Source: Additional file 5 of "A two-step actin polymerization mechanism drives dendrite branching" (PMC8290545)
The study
The authors film the branched dendrites of the PVD neuron in living C. elegans larvae and compare wild type with mutants of several actin regulators, to ask what each contributes to dendrite development.

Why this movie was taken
It shows a gex-3 null mutant. gex-3 encodes the worm Nap1/Hem-2, a subunit of the WAVE Regulatory Complex, which stimulates Arp2/3 to make branched actin. These mutants come from heterozygous mothers, so some maternal product may remain. A matching wild-type movie is Additional file 4. The worm is at the third larval stage (L3), anaesthetised with levamisole under an agarose pad. The single channel (white) is myristoylated GFP expressed in PVD, a membrane marker that shows cell shape; it does not report actin. Each frame is a maximum-intensity projection of 12 planes 0.75 µm apart, from a spinning disk confocal. Frames are 90 s apart; the printed clock (h:min:s) runs from 0 to 1 h 51 min. White arrowheads were added by the authors to point out places of interest. Scale bar 10 µm.

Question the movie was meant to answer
How do the shape and length of PVD dendrites change over time in a gex-3 mutant, and how does this compare with wild type?

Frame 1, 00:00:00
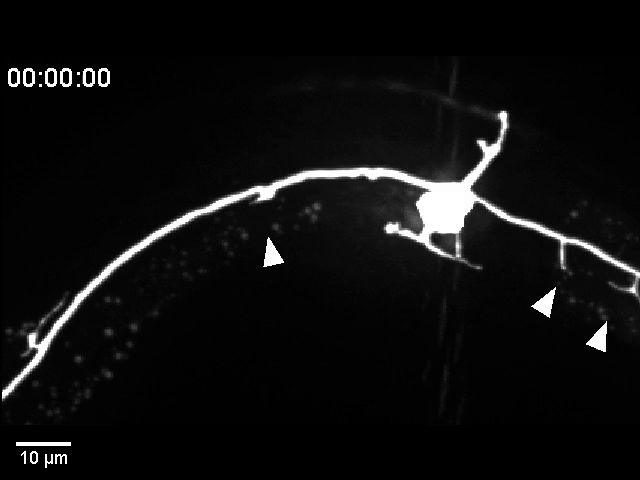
PVD is a sensory neuron that detects harsh touch and spreads its dendrites between the epidermis and body-wall muscle. In wild type, two primary dendrites run along the body. During L2-L3 they send out secondary branches at right angles, which turn at the muscle border to form tertiary branches; quaternary branches follow. Epidermal SAX-7 and MNR-1, with muscle-derived LECT2, activate the receptor DMA-1. With its partner HPO-30, DMA-1 links this guidance to actin assembly, HPO-30 by binding the WAVE complex [PMC10411975]. Without GEX-3, that complex should fail to drive Arp2/3, so the movie tests whether branches can still start, extend and persist.

Here the soma, both primary dendrites and probably the axon look well formed, so outgrowth of the main axes has succeeded, perhaps helped by maternal GEX-3. The axon is the thick process of about 15 µm that leaves the soma and ends where it meets a faint line, probably the ventral nerve cord. The side arbor is sparse: about 135 µm of primary dendrite carries only four secondary branches. One primary dendrite has a stub and, far from the soma, a branch whose arm runs about 10 µm alongside it; the other has a branch of about 5 µm and a small forked one. Two linked stems beneath the soma join a process running along the body, about 19 µm from tip to tip, so branching is not abolished. One frame cannot tell failed initiation from poor extension or retraction; the arrowed sites should help to separate these.

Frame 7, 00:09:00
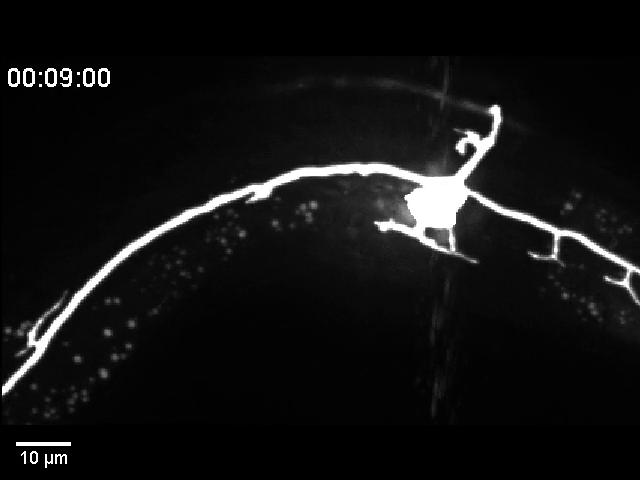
The mutant neuron can still start and extend branches, in brief local bursts. At the arrowed secondary branch nearest the soma, a new process appears between 6:00 and 7:30 near the tip, almost parallel to the primary dendrite. It is already 3-4 µm long when first seen, then reaches about 5 µm by 9:00, giving a lopsided T that resembles tertiary branching. A small spur at the base of the same branch, present from 3:00 to 6:00, is then lost, so some protrusions are short-lived.

The stub on the longest soma process also sprouts at 7:30, and by 9:00 has become a hook plus a fine filament. The arrowed stub on the other primary dendrite barely changes.

Loss of zygotic GEX-3 therefore does not abolish initiation. Residual maternal WAVE complex, another Arp2/3 activator such as WASP, or formin- or Ena-built filaments could supply the actin; a membrane marker cannot distinguish these. Whether the new branches persist is the next test.

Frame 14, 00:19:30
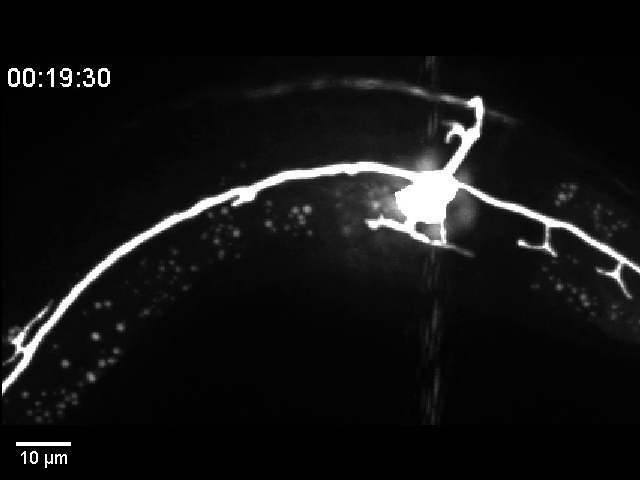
The neuron keeps its new branch but does not lengthen it, so the burst at 7:30 has given way to remodelling in place. The near-soma T-branch keeps an arm of about 5 µm from 9:00 to 19:30. From 15:00 a swelling builds at the tip of that arm and is still a clear knob at 19:30. Another appears at the T-junction at 18:00, and by 19:30 the junction has slimmed while the short outer filament beside it has become thicker. These swellings probably mark membrane gathering at paused sites, perhaps with actin, though the marker cannot show this. Wild-type PVD branches also swell where they pause, and a twig can follow, so a swelling is not by itself a sign of failure. For now this branch is limited by extension rather than by initiation or immediate loss.

On the longest soma process, the hook thins at its curled end, at most a slight retraction. Its fine filament dims as the nerve-cord line sharpens but can still be followed over most of its length, so that change is probably focus. The stub on the other primary dendrite stays unchanged; the distal forked branch comes further into view by drift, without clear growth.

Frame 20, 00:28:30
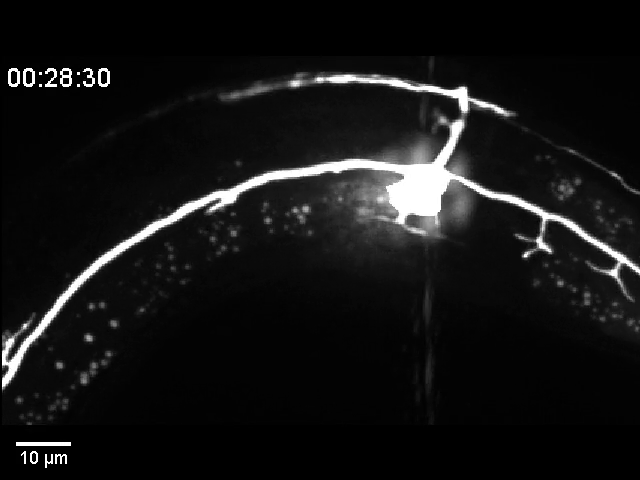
The arrowed T-branch nearest the soma starts a second burst, so its earlier stall was a pause rather than exhaustion. Its junction and short outer arm thicken at about 22:30, and by 24:00 a new side process has emerged there. By 28:30 this has reached 3-4 µm with a knobbed tip, running back alongside the older arm, which stays near 5 µm but becomes thinner. The swelling before outgrowth fits membrane, and probably actin, gathering at a protrusion site. The neuron is adding a twig rather than lengthening its existing arm, so complexity rises without much gain in reach.

The neighbouring forked branch extends its soma-facing arm by perhaps 1-2 µm as a fine filament, so slow extension is still possible. The stub on the other primary dendrite lengthens only marginally.

The processes beneath the soma fade while the nerve-cord line brightens, as expected if the worm shifts in focus, so their dimming is not evidence of retraction. The brighter line strengthens the axon reading, and the hook on it can no longer be measured reliably.

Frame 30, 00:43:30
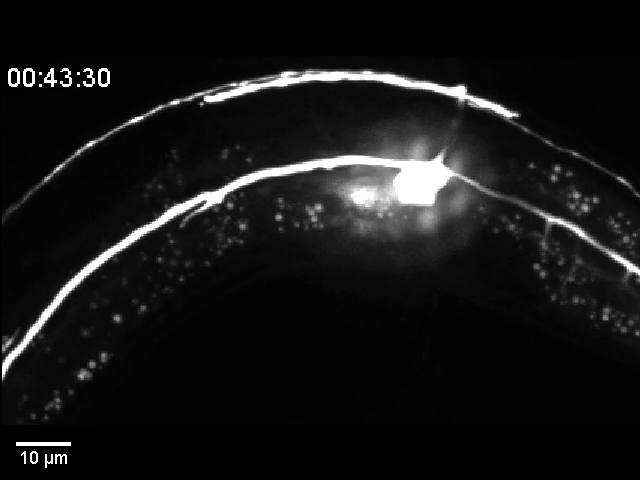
The neuron breaks a long pause with a fast burst: the stub on the primary dendrite across the soma from the T-branches lengthens by about 3 µm between 34:30 and 36:00, a single frame interval. A bright bead gathers at its tip at 34:30, just beforehand. The new part is a thin filament that curves away from the parent dendrite and stays out to 43:30. The granules beside it keep their places across that step, so this is growth rather than a hidden tip coming into focus. Extension without zygotic GEX-3 is therefore intermittent but not necessarily slow: a tip can advance at about 2 µm per minute or more and then stop. The soma-facing tip of the distal forked branch also swells into a bright knob by 36:00, but does not clearly lengthen before it blurs.

The T-branch keeps its arms, including the new twig, through at least 36:00. Its later dimming cannot be called retraction, because the nearby primary dendrite fades too while the nerve-cord processes sharpen, as expected if the worm sinks or rolls through focus. The same applies to the distal forked branch and the processes beneath the soma.

The longest soma process now reads confidently as the axon, joining the cord beside a thinner fibre, possibly the contralateral PVD axon. The rounded body appearing beside the soma is probably another structure entering focus.

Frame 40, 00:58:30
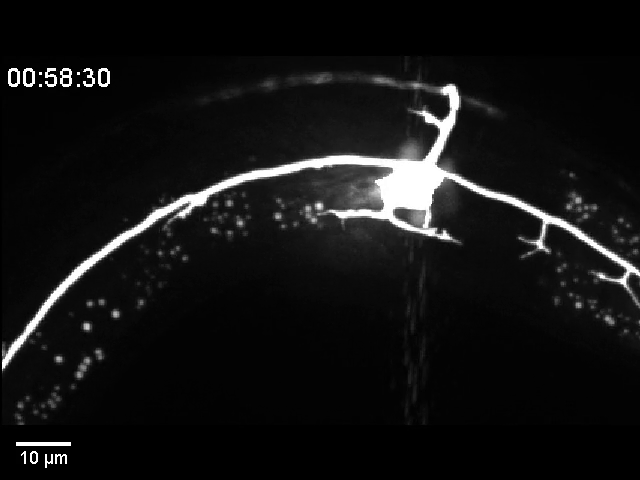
The mutant neuron turns out to have grown while part of its arbor was out of focus. The T-branch, the distal forked branch and the processes beneath the soma are all sharp again by 46:30, so their earlier dimming was a focus change and not retraction. The paired arms beneath the soma now span about 24 µm, against about 20 µm at 13:30, and reach about 27 µm by 58:30, mainly through the arm that runs along the body toward the opposite primary dendrite. The side process on the axon, again measurable, is also longer, about 8 µm against 6 µm at 9:00, and then holds. Slow net growth is therefore possible here, perhaps because residual WAVE complex or membrane supply is greater near the soma, though nothing in the movie reports this.

The soma arms also carry short spurs, the nearest thing in this neuron to quaternary twigs. The one hanging from the longer arm shrinks while its parent extends, so growth and retraction coexist within one process. On the T-branch, both soma-facing arms stay at about 4-5 µm.

The stub on the other primary dendrite remains out after refocusing, and from 57:00 a swelling stands on the outer side of its base. Membrane is probably collecting there, as it did at its tip before the last extension.

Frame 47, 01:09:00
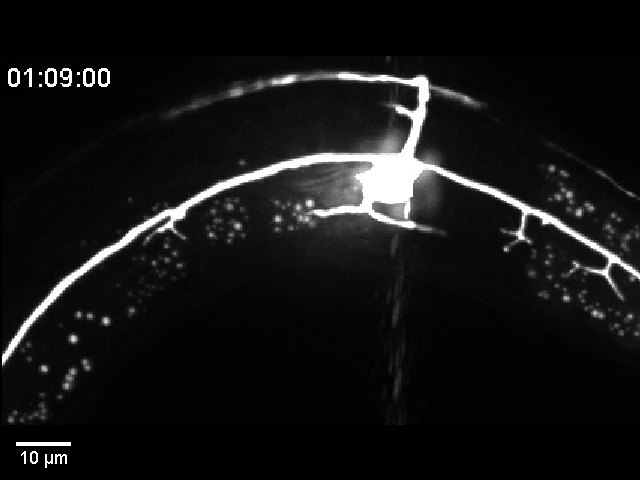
The neuron renews branching along both primary dendrites while pruning fine spurs beneath the soma, so zygotic loss of GEX-3 still leaves initiation possible more than an hour in. On the opposite primary dendrite, the swelling at the base of the stub launches a soma-facing prong between 1:07:30 and 1:09:00, already about 3 µm long when first seen, and the stub becomes a fork. The granules around it barely move between those frames, so this is fresh growth and not an exposed arm. The distal fork follows the same course: its soma-facing tip swells at 1:03:00, sends out a bent filament by 1:04:30, and the arm goes from about 6 to 8.5 µm by 1:09:00. A third site is a bump of about 1 µm, visible from 1:04:30 on bare primary dendrite just beyond the T-branch, probably a new secondary branch starting.

Swelling followed by a sudden thin protrusion suggests that membrane, and probably actin, gather first and are then released into a filopodium-like tip. WAVE-independent actin assembly or residual complex could power this step.

Elsewhere reach scarcely changes. The T-branch holds its arms, the lower one now ending in a knob. Beneath the soma, small spurs on both arms disappear by about 1:01:30 while the arms themselves stay sharp, which favours retraction.

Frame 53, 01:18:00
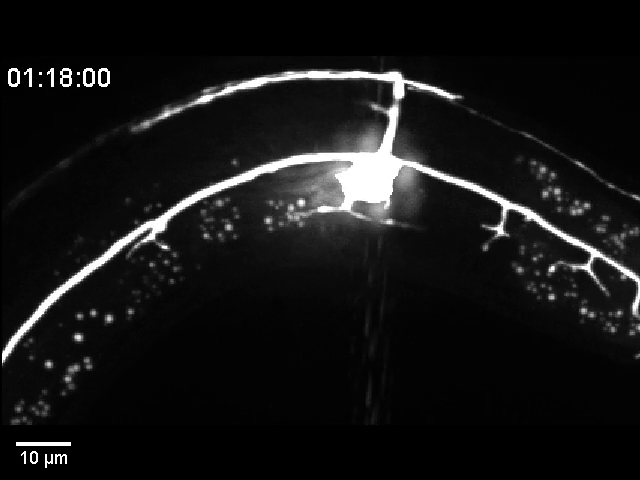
The mutant neuron keeps the branches it has recently made but barely lengthens them, so the renewed branching of the last interval has given way to another pause with tip remodelling. The fork on the opposite primary dendrite keeps both prongs. The new soma-facing one stays close to 3 µm and its end swells from 1:12:00. On the distal fork, the angular end of the soma-facing arm smooths into a single curve by 1:16:30, and its tip looks swollen at 1:18:00, though a granule may add to this; the arm stays roughly 8-9 µm long. Both resemble the swellings seen during pauses in wild type.

The bump beyond the T-branch never exceeds about 1 µm and nearly flattens at 1:16:30 before showing again. If it is a nascent secondary branch, it has started without extending. Short filopodia that fail beyond about 1.5 µm are also seen when PVD lacks recycled DMA-1 receptor [PMC13246438], so weak coupling of the receptor to actin is a plausible reason here, though a guess.

At the T-branch, the upper soma-facing arm becomes thicker by about 1:13:30 and then holds, while the fine outer spur dwindles, a local exchange without added reach. The processes beneath the soma thin and dim as the axon and nerve cord sharpen, so this probably reflects focus, not retraction. A further secondary branch beyond the distal fork drifts into view and is not new growth.

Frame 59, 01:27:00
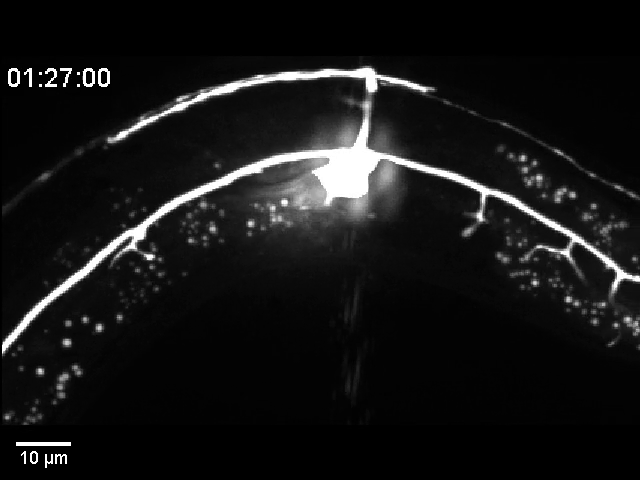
The mutant neuron gathers membrane in two branches without clearly extending either, so growth remains paused. On the T-branch nearest the soma, the lower arm, which already ended in a small knob, broadens along its length at 1:25:30 and is thickest at its tip by 1:27:00, as if membrane had moved outward; it is still about 4 µm long. The upper soma-facing arm looks thinner by then. On the opposite primary dendrite, the fork keeps both prongs, and its soma-facing one, whose end has been swollen on and off since 1:12:00, is still bright there at 1:25:30. It may have gained up to 1 µm, but granules lie over its tip. Membrane is probably collecting where there is too little branched actin to advance at once. Swelling preceded outgrowth at several sites earlier, so these could be sites of another attempt.

The distal fork barely changes. The bump beyond the T-branch is no longer distinct; it may have been reabsorbed or turned out of view, which weakens its reading as a nascent branch. The processes beneath the soma fade as the nerve-cord fibres sharpen, so focus again explains their loss better than retraction. The farther secondary branch is revealed by drift.

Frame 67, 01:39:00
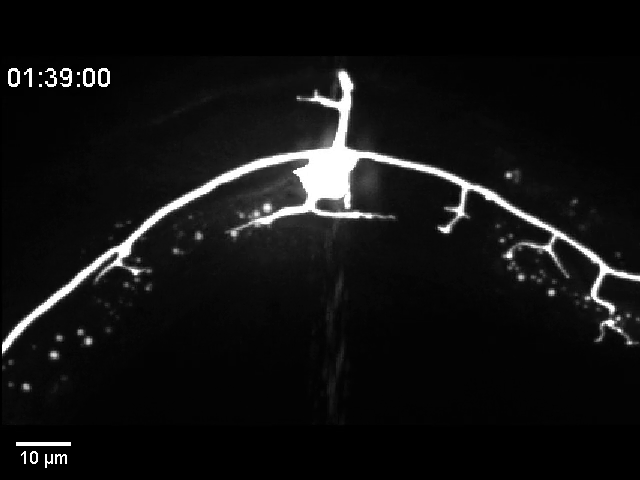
The mutant neuron has kept its arbor and extended parts of it while they were blurred. The two arms beneath the soma reappear at 1:37:30, together with the axon's side process, just as the nerve cord disappears. That coordinated switch is a focal shift, so the arms had faded, not retracted. But they return longer: they now span about 31 µm, against about 27 µm near 1:03:00. The gain is mostly in the arm directed toward the opposite primary dendrite, and is more than stretching of the body is likely to give, although granules hid that tip earlier.

The two swollen tips have also advanced. The T-branch's lower arm now ends in a thick foot bent toward the soma, making it about 6 µm along its length where it had been about 4 µm. On the opposite primary dendrite, the soma-facing prong has slimmed and reaches about 5 µm, against nearly 4 µm at 1:28:30. Membrane gathering was therefore followed by modest growth at both sites, which fits a swell-then-extend cycle, although the blurred frames hide the moment of growth at the foot.

The bump beyond the T-branch is briefly distinct again at 1:37:30, so rotation or focus may have hidden it. The distal fork holds. The farther secondary branch now shows a bent stem and forked end, revealed rather than newly built. Existing branches thus persist without zygotic GEX-3, and some still lengthen.

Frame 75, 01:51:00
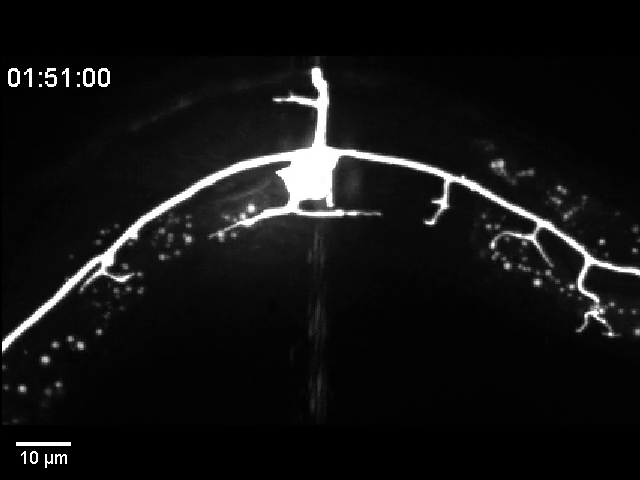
The mutant neuron ends the movie maintaining its main branches, extending one and trimming fine twigs on others. On the opposite primary dendrite, the soma-facing prong swells along its middle at 1:42:00 with a thin tip ahead of the swelling, then thins into a smooth curve about 6 µm long by 1:51:00, roughly twice its length when it first appeared. This is slow extension through another swelling.

The T-branch loses ground instead: its fine outer spur is almost gone by 1:51:00 and the upper soma-facing arm shortens slightly to about 3 µm, while the lower arm keeps its bent foot at nearly 6 µm. The small spur on the axon's side process shrinks almost to nothing. The arms beneath the soma still span about 31 µm, the soma-facing arm of the distal fork stays at about 9 µm, and the farther branch keeps its layout. The bump just beyond the T-branch never becomes a branch.

Across the movie, branches could start, mostly persist and sometimes lengthen, often in brief steps of a few µm that followed a swelling, but such steps were few and fine spurs were often lost. This fits too little WAVE-driven branched actin to start and sustain many branches, though actin was not imaged.

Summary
PVD builds its arbor by starting side branches on its primary dendrites, extending them along epidermal cues, and keeping some. At 0:00 the gex-3 mutant has well-formed primary dendrites but only four secondary branches on about 135 µm of them. The near-soma branch sprouts an arm at 6:00-7:30 and a twig by 24:00; by 1:51:00 it keeps a lower arm of nearly 6 µm but only a shortened upper arm and almost no outer spur. The stub on the opposite primary dendrite jumps out by about 3 µm at 34:30-36:00 and grows a second prong at 1:07:30-1:09:00, which doubles to about 6 µm by 1:51:00. Several fadings (28:30, 1:27:00) were focus shifts that later reversed.

Growth is uneven but cumulative, and often comes as sudden steps of about 3 µm between long pauses. The paired arms beneath the soma span about 19 µm at 0:00, 27 at 58:30 and 31 at 1:51:00. The axon's side process grows from about 3 to 8-9 µm, and the soma-facing arm of the distal fork from about 4 to 9 µm.

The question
Without zygotic GEX-3, branches start, fork, mostly persist and sometimes lengthen, while fine spurs retract. The near-soma branch shows initiation, pausing and partial loss (28:30, 58:30, 1:51:00); the opposite fork shows delayed growth (36:00, 1:09:00, 1:51:00).

The wild-type movie (Additional file 4, 66 min) differs most in how many branches there are. It starts with about 17 secondary branches on roughly 125 µm of primary dendrite, about four times the density here and on both sides of the dendrite. Many already have tertiary arms, which then gain numerous quaternary twigs. The mutant makes no lasting quaternary branches. Three well-resolved wild-type tertiary arms gained about 5-9 µm in 66 min; the mutant's best arms, the distal fork and the longer arm beneath the soma, gained about 4-5 µm in the same time, and most sites less. So the mutant seems to lack sites and twigs even more than it lacks extension at the sites it has. This is one worm of each genotype, with stage not matched exactly, and rolling and focus limit lengths. Actin and maternal GEX-3 were not imaged.

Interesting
1. Membrane swellings often precede outgrowth: 22:30 before the twig, 34:30 before the stub's extension, 57:00-1:07:30 before the prong, and 1:03:00 before the distal fork's new filament. The tip knob at 16:30-19:30 did not extend its own arm, so they do not guarantee growth. Wild-type branches show the same swelling, pause and protrusion (Additional file 1), so this cycle probably runs without full WAVE activity, perhaps through Ena/VASP or WASP. I am fairly sure of the order, not of the cause. Faster two-colour imaging of membrane and actin, and double mutants, would test it.

2. The arms beneath the soma lengthen more than any branch on the primary dendrites. Wild type has a similar process there, running along the body like a tertiary branch. Residual WAVE complex or membrane supply might be greater near the soma; this is speculative. Tagged GEX-3 in several animals would test it.

3. The spacing between landmarks along the primary dendrites rises by about 20% (near-soma branch to distal fork, about 15 to 18.5 µm; the two stems beneath the soma likewise), while the axon stays near 14.5 µm. The body may be relaxing from levamisole-induced contraction or changing its bend, stretching the dendrites passively; this is too little to explain the soma arms. I am moderately sure of the measurement. Muscle or cuticle landmarks, or another anaesthetic, would test it.

